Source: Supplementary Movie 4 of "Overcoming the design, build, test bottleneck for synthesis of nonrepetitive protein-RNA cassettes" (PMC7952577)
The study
The authors measure binding of three phage coat proteins (MCP, PCP, QCP) to thousands of RNA hairpin variants in bacteria, train a neural network on the scores, and use it to design RNA cassettes carrying ten different, non-repeated binding sites, which they then test in cells.

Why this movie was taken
It tests a cassette whose ten sites were absent from the measured library and were chosen because the model scored them as sites for both PCP and QCP. Live human U2OS cells were transiently transfected with the cassette (CMV promoter) and a plasmid encoding PCP-3xGFP. Green is PCP-3xGFP, whether or not bound to RNA; grey is the differential interference contrast (DIC) image, merged in one panel. Single Z-plane, epifluorescence, x40 oil objective, 37 °C, imaged after 24–48 h. The methods give 30 s between frames and 1.5 s exposure for time-lapse movies; 54 frames. No clock or scale bar is visible in the first and last frames.

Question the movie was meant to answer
How is the green signal distributed in cells given this cassette, how does it compare with features in the DIC image, and does it change over time?

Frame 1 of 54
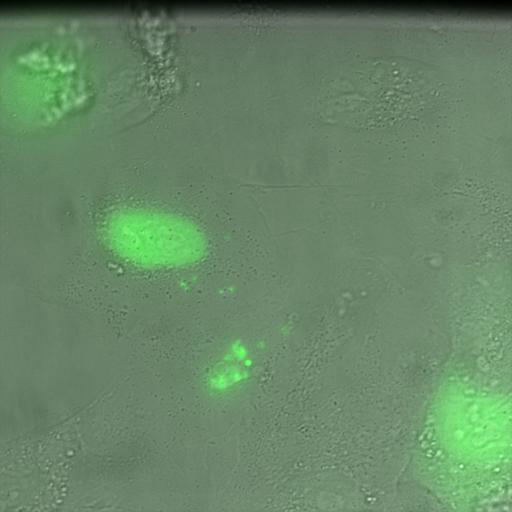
These U2OS cells are running a two-part RNA-tagging system. One plasmid makes a CMV-driven transcript carrying ten different hairpins, and the other makes PCP-3xGFP. PCP normally grips its hairpin as a dimer, so a fully occupied cassette could gather about 60 GFPs and stand out as a spot against unbound protein. The experiment asks whether hairpins known only from the model's predictions can do this in a human cell.

Expression is uneven, as expected of transient transfection: several cells visible only by DIC have little or no signal. In the central cell, PCP-3xGFP fills a smooth oval that is probably the nucleus, suggesting a large, mostly diffuse nuclear pool, while the surrounding cytoplasm is dim. Outside the oval, the protein is concentrated in small puncta and a larger clump of bright granules, although whether the clump belongs to the same cell is unclear. The clump is far too big to be one RNA; it could be many cassette RNAs condensed with PCP, aggregated protein, or GFP held in lysosomes or other vesicles. A cell at the edge has a bright central region and weaker signal around it, whereas a granular cell in the opposite corner looks rounded and possibly unhealthy. Location alone cannot show binding; the puncta's movement and their match to DIC granules come next.

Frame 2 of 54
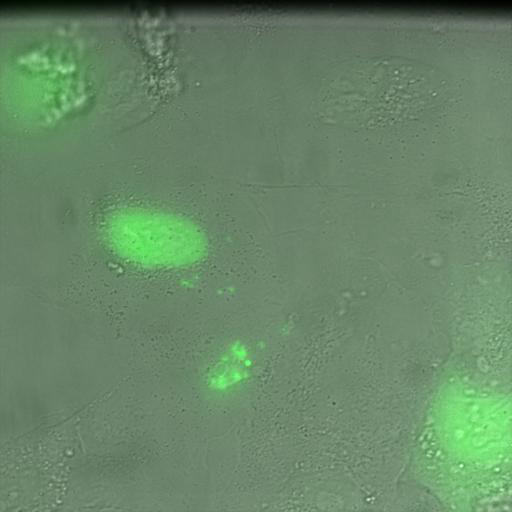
The PCP-3xGFP puncta stay close to where they were but are not frozen, which suggests cargo that is large, crowded or tethered. Over about 30 s, the small group beside the nucleus changes from a loose cluster to a flatter streak, while the neighbouring pair barely shifts. The clump's granules keep their general arrangement, including the bright round one at its edge. If the oval is a typical U2OS nucleus, about 20 µm long, these shifts are probably a micrometre or less. In other mammalian cells, freely diffusing single mRNAs usually travel several micrometres in that time and would blur during a 1.5 s exposure. The persistent puncta are therefore more likely to be multi-RNA assemblies, protein aggregates or vesicles such as lysosomes, although anchored RNAs remain possible. Small bright dots in the grey image sit under the puncta, but in this compressed merged file sharp PCP-3xGFP signal may itself print into the grey, so they are not good evidence for DIC granules.

The nuclear pool stays diffuse, with no distinct bright transcription site.

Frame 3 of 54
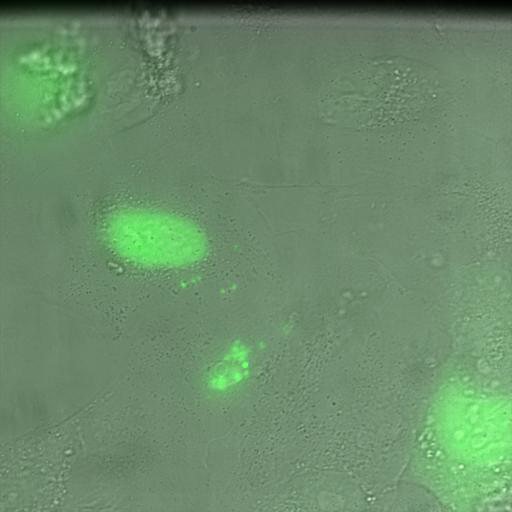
The PCP-3xGFP puncta keep shuffling locally, as expected of cargo jostled in crowded cytoplasm or carried in short steps by motors. The group under the nucleus now resolves into a short row of separate spots, so it is probably several particles rather than one body changing shape. The neighbouring pair moves less than about 1 µm on the assumed nuclear scale and keeps its spacing. A faint punctum off the nuclear end appears about 2 µm away, if it is the same particle, so mobility is not uniform.

Within the clump, the granules rearrange slightly and part of the signal now outlines a rounded, dimmer core. This could be PCP-3xGFP around a vesicle or packed between vesicles, but a slight focus change could also make a ring. The faint patch beyond the clump remains beside the same DIC granules, modestly strengthening the vesicle explanation without excluding RNA. The nuclear pool shows no clear change.

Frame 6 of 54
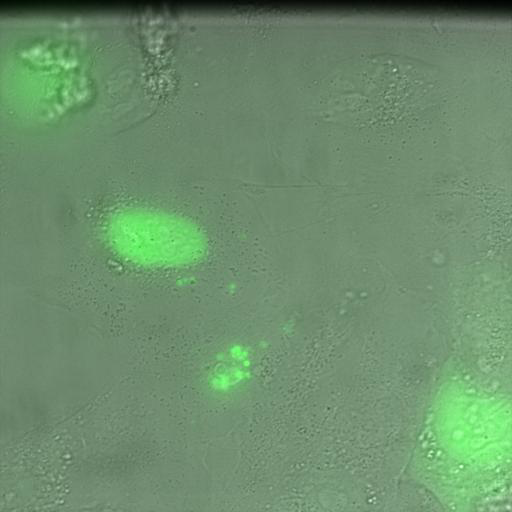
The PCP-3xGFP particles keep regrouping over short distances, behaving as several partly independent bodies. The pair that had held its spacing draws together over about 90 s, from roughly 2.5 µm apart on the assumed nuclear scale to nearly touching, while the row under the nucleus tightens again. The particles may be meeting, being carried along a shared track or overlapping in projection; a single plane cannot prove fusion. The faint punctum off the nuclear end is far more mobile, if it is the same one: it moves about 3 µm outward in one 30 s interval, about 4.5 µm away from there in the next, and ends a little farther out and dimmer. Such back-and-forth steps fit brief motor runs or a loosely confined particle.

In the clump, granules now look rounder and more separate, and a dimmer one becomes visible at the nuclear-facing side, perhaps by moving into focus. Such discrete, round bodies fit vesicles or droplet-like condensates better than one solid aggregate. A rounded DIC outline still lies against the dim core, and the outlying patch stays with its granules, which favours vesicles but does not exclude RNA beside them. The nuclear pool stays diffuse and steady.

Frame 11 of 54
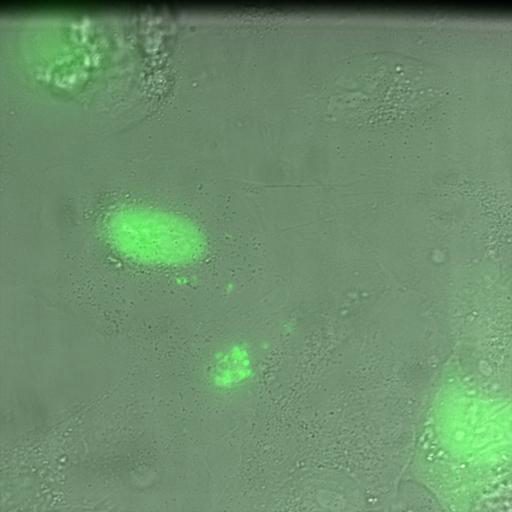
The PCP-3xGFP particles remain confined, and the pair that drew together stays as one elongated spot through these 2.5 minutes. A chance crossing would probably have separated, so the two are more likely attached or sharing a tether, though fusion is still unproven. The row under the nucleus keeps regrouping, ending as a bright spot with a fainter neighbour. The faint punctum off the nuclear end first lies farther out, then a similar one appears about 5 µm closer to the nucleus on the assumed nuclear scale; if it is one particle, it moves back and forth rather than leaving steadily.

The clump's granules pack into a blockier mass around dim, rounded gaps but keep their identity as a group, as crowded vesicles or sticky condensates could; refocusing may contribute.

The granular corner cell shifts and turns by several micrometres while its neighbours stay put, so stage drift is not the cause. That is fast for crawling U2OS cells and suggests a rounded, poorly attached cell, a poor guide to normal PCP distribution. The nuclear pool remains diffuse.

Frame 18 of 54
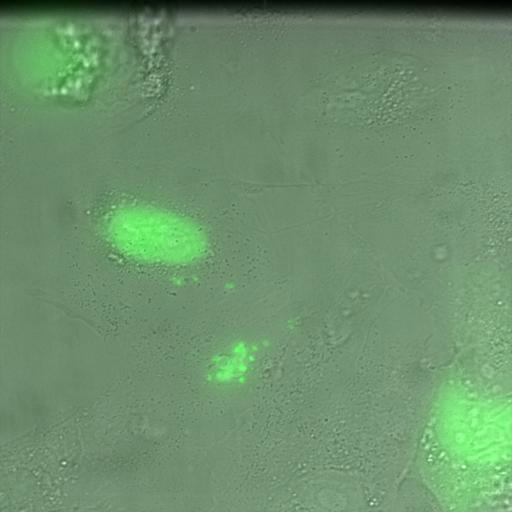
The clump loosens over these 3.5 minutes, showing that many of its PCP-3xGFP granules are separate bodies held weakly together. The blocky mass opens into a more ragged group, with round granules now distinct along its margins, one of them in the gap toward the nearby outlying punctum. That weakens a single solid aggregate and fits clustered vesicles, or condensates that touch without merging. Refocusing could account for some of the separation, and a rounded, dimmer core remains.

The joined pair stays a single elongated spot but turns from upright to nearly flat, as two attached particles would; this supports attachment without proving fusion. The row under the nucleus spreads again, so its earlier tightening was reversible. The faint punctum off the nuclear end is no longer clear, having perhaps left the focal plane.

The outlying patch resolves into a few dots that still move only locally. The corner cell's granules continue to turn. The nuclear pool remains diffuse and similarly bright, giving no sign of a large transfer into the puncta.

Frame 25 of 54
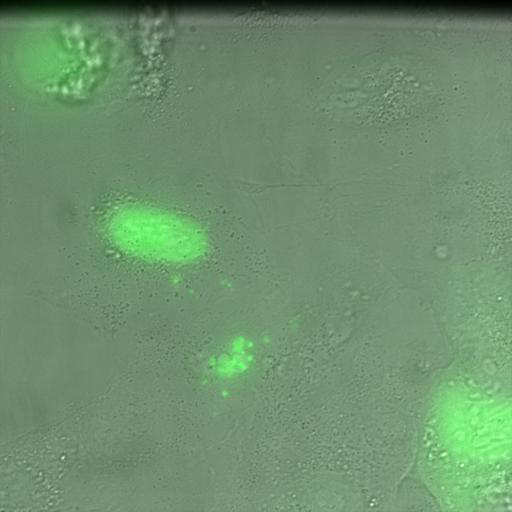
The clump releases a granule, the clearest sign yet that its PCP-3xGFP bodies are separable particles. The bright round granule at the lower margin edges outward for about 2.5 minutes, jumps roughly 2 µm in 30 s, then pauses, ending about 4 µm from where it began on the assumed nuclear scale. It stays compact throughout. Such uneven travel fits a vesicle or small condensate caught by a motor or freed from a tether, though passive motion could also cover this distance. A dimmer neighbour also separates and fades, perhaps by leaving focus, while the remaining mass stays compact.

The joined pair first stretches, then resolves into two spots about 1.5 µm apart. My attachment reading therefore needs softening: these particles stayed close for minutes without fusing, as touching vesicles or sticky, non-merging bodies could. Under the nucleus, a faint spot now lies almost 4 µm from the brighter one.

The nuclear pool remains diffuse and steady. None of this motion identifies cassette RNA in the particles.

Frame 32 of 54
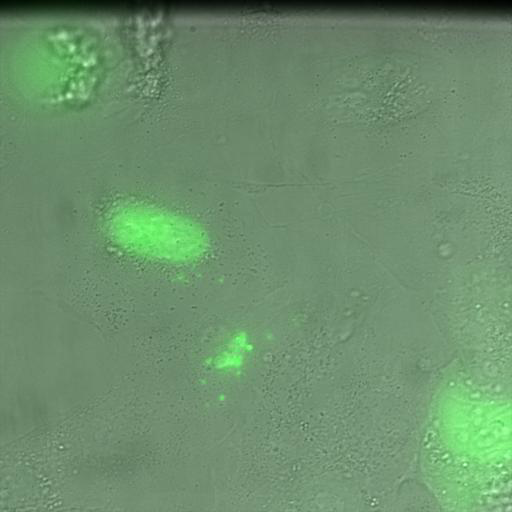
The clump pulls back together while its released granule stays out, so these PCP-3xGFP bodies can reassociate as well as separate. Two round granules stand about 2.5 µm apart on the outer margin for the first minute. Within the next minute the lower one is lost as a separate spot and the upper brightens against the mass, which turns blockier and hides the dim core. They may have met, or the lower may have joined the mass or left the focal plane; DIC outlines also change sharpness, so some compaction could be focus. The released granule drifts only about 1 µm further, so its earlier jump was a brief episode, perhaps a short motor run.

Over that same minute the loose pair becomes one spot and a faint punctum appears just under the nucleus, several micrometres from any earlier candidate. Either a particle made a fast run or one came into focus.

The nuclear pool stays diffuse and about as bright, so the regrouping needs no fresh protein from it.

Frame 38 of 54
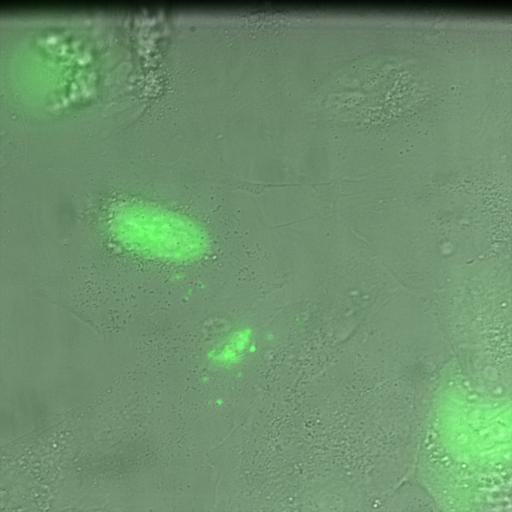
The PCP-3xGFP particles under the nucleus disperse into the cytoplasm, so their grouping is again reversible. The spot left by the loose pair shifts about 4 µm toward its neighbours on the assumed nuclear scale, but unevenly: about 2 µm comes in the first 30 s and the rest in smaller steps over the next 2.5 minutes, as expected of a short run followed by confined movement. A punctum appears below the row within 30 s and another joins it farther out by frame 37, leaving a string of dots. These may be particles separating along a track or entering the focal plane; the last punctum under the nucleus is no longer distinct.

The clump changes less: it becomes a smoother diagonal mass, while the bright granule on its outer margin stands slightly freer. The released granule again drifts only about 1 µm.

Paired round DIC outlines sharpen on the clump's nuclear-facing side, probably through refocusing, yet show little GFP. PCP-3xGFP therefore does not mark every vesicle-like body, which tempers my vesicle reading, although selected vesicles such as lysosomes remain possible alongside condensates. The nuclear pool stays diffuse and steady.

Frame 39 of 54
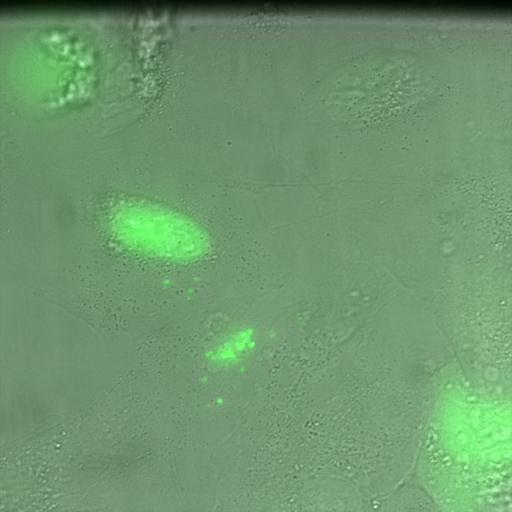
The PCP-3xGFP particles under the nucleus move independently, which suggests that no single tether holds the group. In 30 s the one nearest the nucleus appears to shift about 2.5 µm away from both the nucleus and its neighbours, on the assumed nuclear scale. Another moves about 2 µm toward the nucleus, while the two lower ones stay within about 1 µm. Because the directions differ, drift of the whole cell or stage cannot explain this. A short motor run could cover the longest step in seconds, but loosely confined diffusion could too, and identities across one interval are uncertain.

In the clump, the bright outer granule moves about 1 µm along the margin and now touches the mass, which again looks granular. Its smoother look earlier was therefore probably partly focus, not merging. The outlying patch remains with its rounded DIC outlines, modestly supporting selected vesicles there. The released granule barely moves, and the nuclear pool stays diffuse; it brightens slightly together with the cell-free background, so this does not report a gain of protein.

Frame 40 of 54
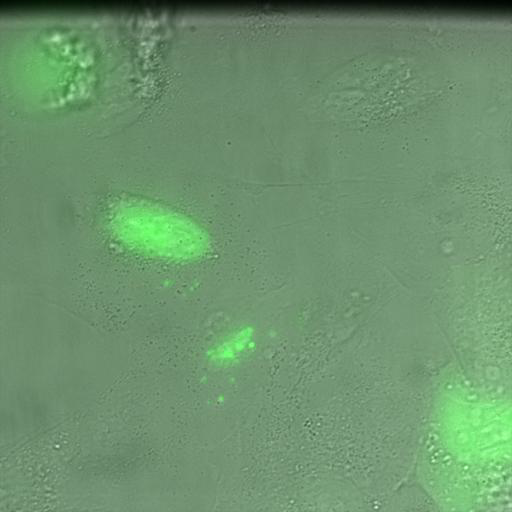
A small PCP-3xGFP punctum beside the clump makes the largest move, while its neighbours hardly shift, so mobility again differs between bodies in the same small region. If it is the same particle, it travels about 3 µm in 30 s along the clump's outer side, on the assumed nuclear scale. The brighter outlying punctum shifts only about 0.6 µm. A brief motor run or a loosely confined particle could do this, and one interval cannot separate them.

Under the nucleus, the particle that had shifted toward the nucleus closes on its lower neighbour again, to just over 1 µm, while the one that had moved away from the group stays about 5 µm from it. Only part of the last separation was therefore reversed. The lowest particle is now barely visible, perhaps out of focus.

The clump's outer granule holds its place as the mass beside it looks smoother. DIC detail also changes slightly, so focus may explain that smoothing. The nuclear pool stays diffuse, and none of these motions shows whether the particles contain cassette RNA.

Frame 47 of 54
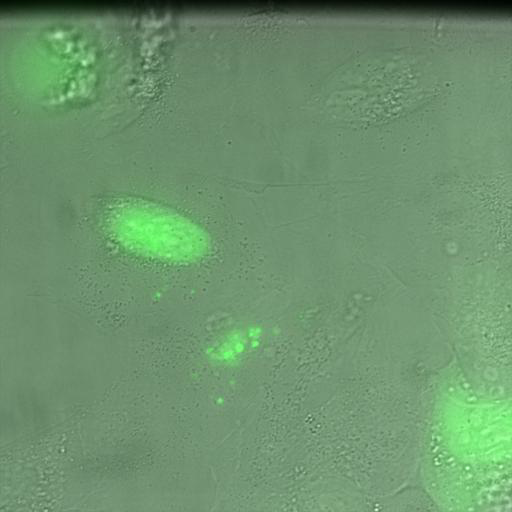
The clump again proves to be a cluster of separate PCP-3xGFP bodies. Over these 3.5 minutes its smooth diagonal mass resolves into round granules: a bright central one about 1.5 µm across on the assumed nuclear scale, and a few at the outer end with a slight gap behind them. Neighbouring DIC outlines sharpen too, so refocusing probably contributes. Even so, granules that crowd together for minutes and stay individually round look more like packed vesicles, or condensates that stick without coalescing, than one fluid droplet. Non-merging condensates are plausible for these molecules: in vitro, granules of PCP and hairpin RNA are gel-like rather than liquid (PMC9649756). Those DIC-visible outlines still carry little GFP.

Beyond the clump, a dim punctum, if it is one particle throughout, first moves toward the clump, then outward to the brighter outlying punctum by frame 46, and partly back by frame 47. Excursions of several micrometres with little net displacement suggest confinement or bidirectional transport; the brighter one barely moves.

Under the nucleus, one particle drifts about 3 µm outward and the lowest is lost. The nuclear pool stays diffuse and steady, and a DIC rim now traces the upper edge of the same oval, strengthening the case that it is the nucleus.

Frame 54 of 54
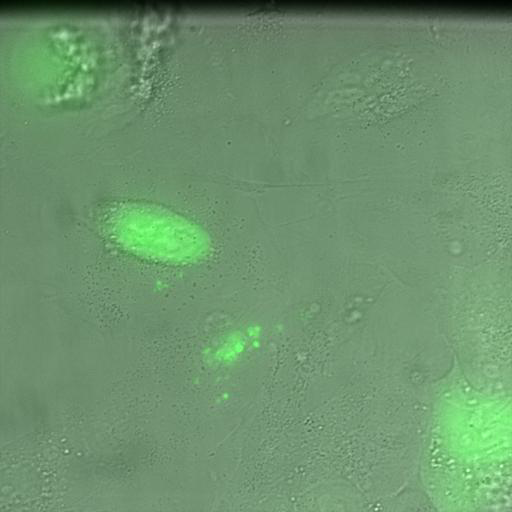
The PCP-3xGFP particles under the nucleus gather again. Between frames 48 and 49, two particles about 6 µm apart on the assumed nuclear scale both shift roughly 2.6 µm toward the nucleus while the nucleus and clump stay put. They may share a moving part of the cytoskeleton or cytoplasm, so my earlier independence holds only at times. By frame 51 the fainter one is about 4 µm from the brighter, and by frame 52 about 3 µm; in the last minute, more dots appear there and near the nuclear edge, perhaps by entering focus.

The clump keeps its outer granules as its centre blurs slightly by the end. Dim puncta reappear between it and the outlying punctum. Rounded DIC bodies sharpen around the outlying patch, but many carry little GFP, so overlap with vesicles is selective at best.

Over about 27 minutes the PCP-3xGFP in the nucleus stays diffuse and about as bright, although the bright oval is roughly a tenth narrower than at the start, through a change of nuclear shape or of focus. The puncta persist, repeatedly regrouping. This is compatible with cassette-RNA assemblies, but vesicles or protein aggregates remain possible; a no-cassette control or RNA probe would help separate them.

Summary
Cells make a CMV-driven cassette RNA with ten predicted hairpins and PCP-3xGFP, which should gather into spots where sites are occupied. From the start, the central cell holds a large, diffuse nuclear pool, while small puncta lie beside the nucleus and a granular clump lies farther away.

By about 2.5 min a loose pair near the nuclear end had drawn together; it separated again by 12 min and was one spot from about 14 min. The puncta under the nucleus scattered into a string by about 18.5 min and partly regrouped from 24 min. Between 9 and 12 min the clump released a compact granule. Later the clump tightened into a diagonal mass (19 min), then looked granular again by 23 min, partly through focus. Over the movie its total signal fell by about a quarter and its footprint by nearly a third; released granules explain little of this, and focus or bleaching may explain the rest.

These reversible associations suggest distinct bodies that stick, share tethers or ride motors rather than a fused drop. The nuclear pool kept its brightness through 26.5 min, although the oval became about a tenth narrower. RNA content remains unseen.

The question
Partly answered. PCP-3xGFP is diffuse in the nucleus, which a DIC rim partly outlines late on, dim in surrounding cytoplasm, and concentrated in cytoplasmic puncta and a clump (frames 1 and 54). Some signal lies by rounded DIC bodies, notably around the outlying patch, but many such bodies carry little GFP (frames 39 and 54). The match is therefore selective. For the small puncta it cannot be judged in this merged, compressed file, because sharp GFP may also print into the grey, and a single plane cannot show whether GFP is inside any body.

The pattern persists while particles move, separate and regroup (frames 6, 25, 39 and 54). It fits cassette binding, but vesicles or aggregates fit too. The study's negative-control movie shows mostly diffuse signal without a comparable clump, but it uses QCP-BFP and another cassette, so it does not test PCP-3xGFP's own tendency to clump. Without PCP-3xGFP alone or an RNA probe, the movie cannot show that binding caused the puncta.

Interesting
1. The clump ends about 4 µm nearer the nucleus, partly because its far margin thins, while its released granule stays out on the other side (frames 1 and 54; assumed nuclear scale). It may sit in slowly flowing cytoplasm or a different cell. Net shift: fairly sure; cause: unsure. Test with a membrane marker, then actin or microtubule inhibitors.

2. Clump granules touch for minutes yet stay round, and one leaves (frames 11–25). They could be lysosomes or non-merging condensates. In vitro, granules of PCP and hairpin RNA are gel-like, and a control RNA without designed hairpins makes none (PMC9649756), so solid-like granules are plausible here. Separability: fairly sure; identity: unsure. Test with LysoTracker, cassette RNA FISH and photobleaching recovery.

3. PCP-3xGFP is far brighter in the nucleus than around it. A dimer of roughly 190 kDa would enter slowly by passive diffusion, so an import signal or nuclear retention is likely; coat proteins are often given a nuclear import signal to keep unbound protein out of the cytoplasm (PMC6913125). The companion movie of PCP with a different model-designed PP7 cassette also shows bright nuclei, so enrichment is not special to this cassette, but the PCP movie with the 10xPP7-OL cassette shows bright cytoplasm too. Enrichment: quite sure; mechanism: a guess. Test by checking the construct, mutating any signal, and comparing cells without cassette.

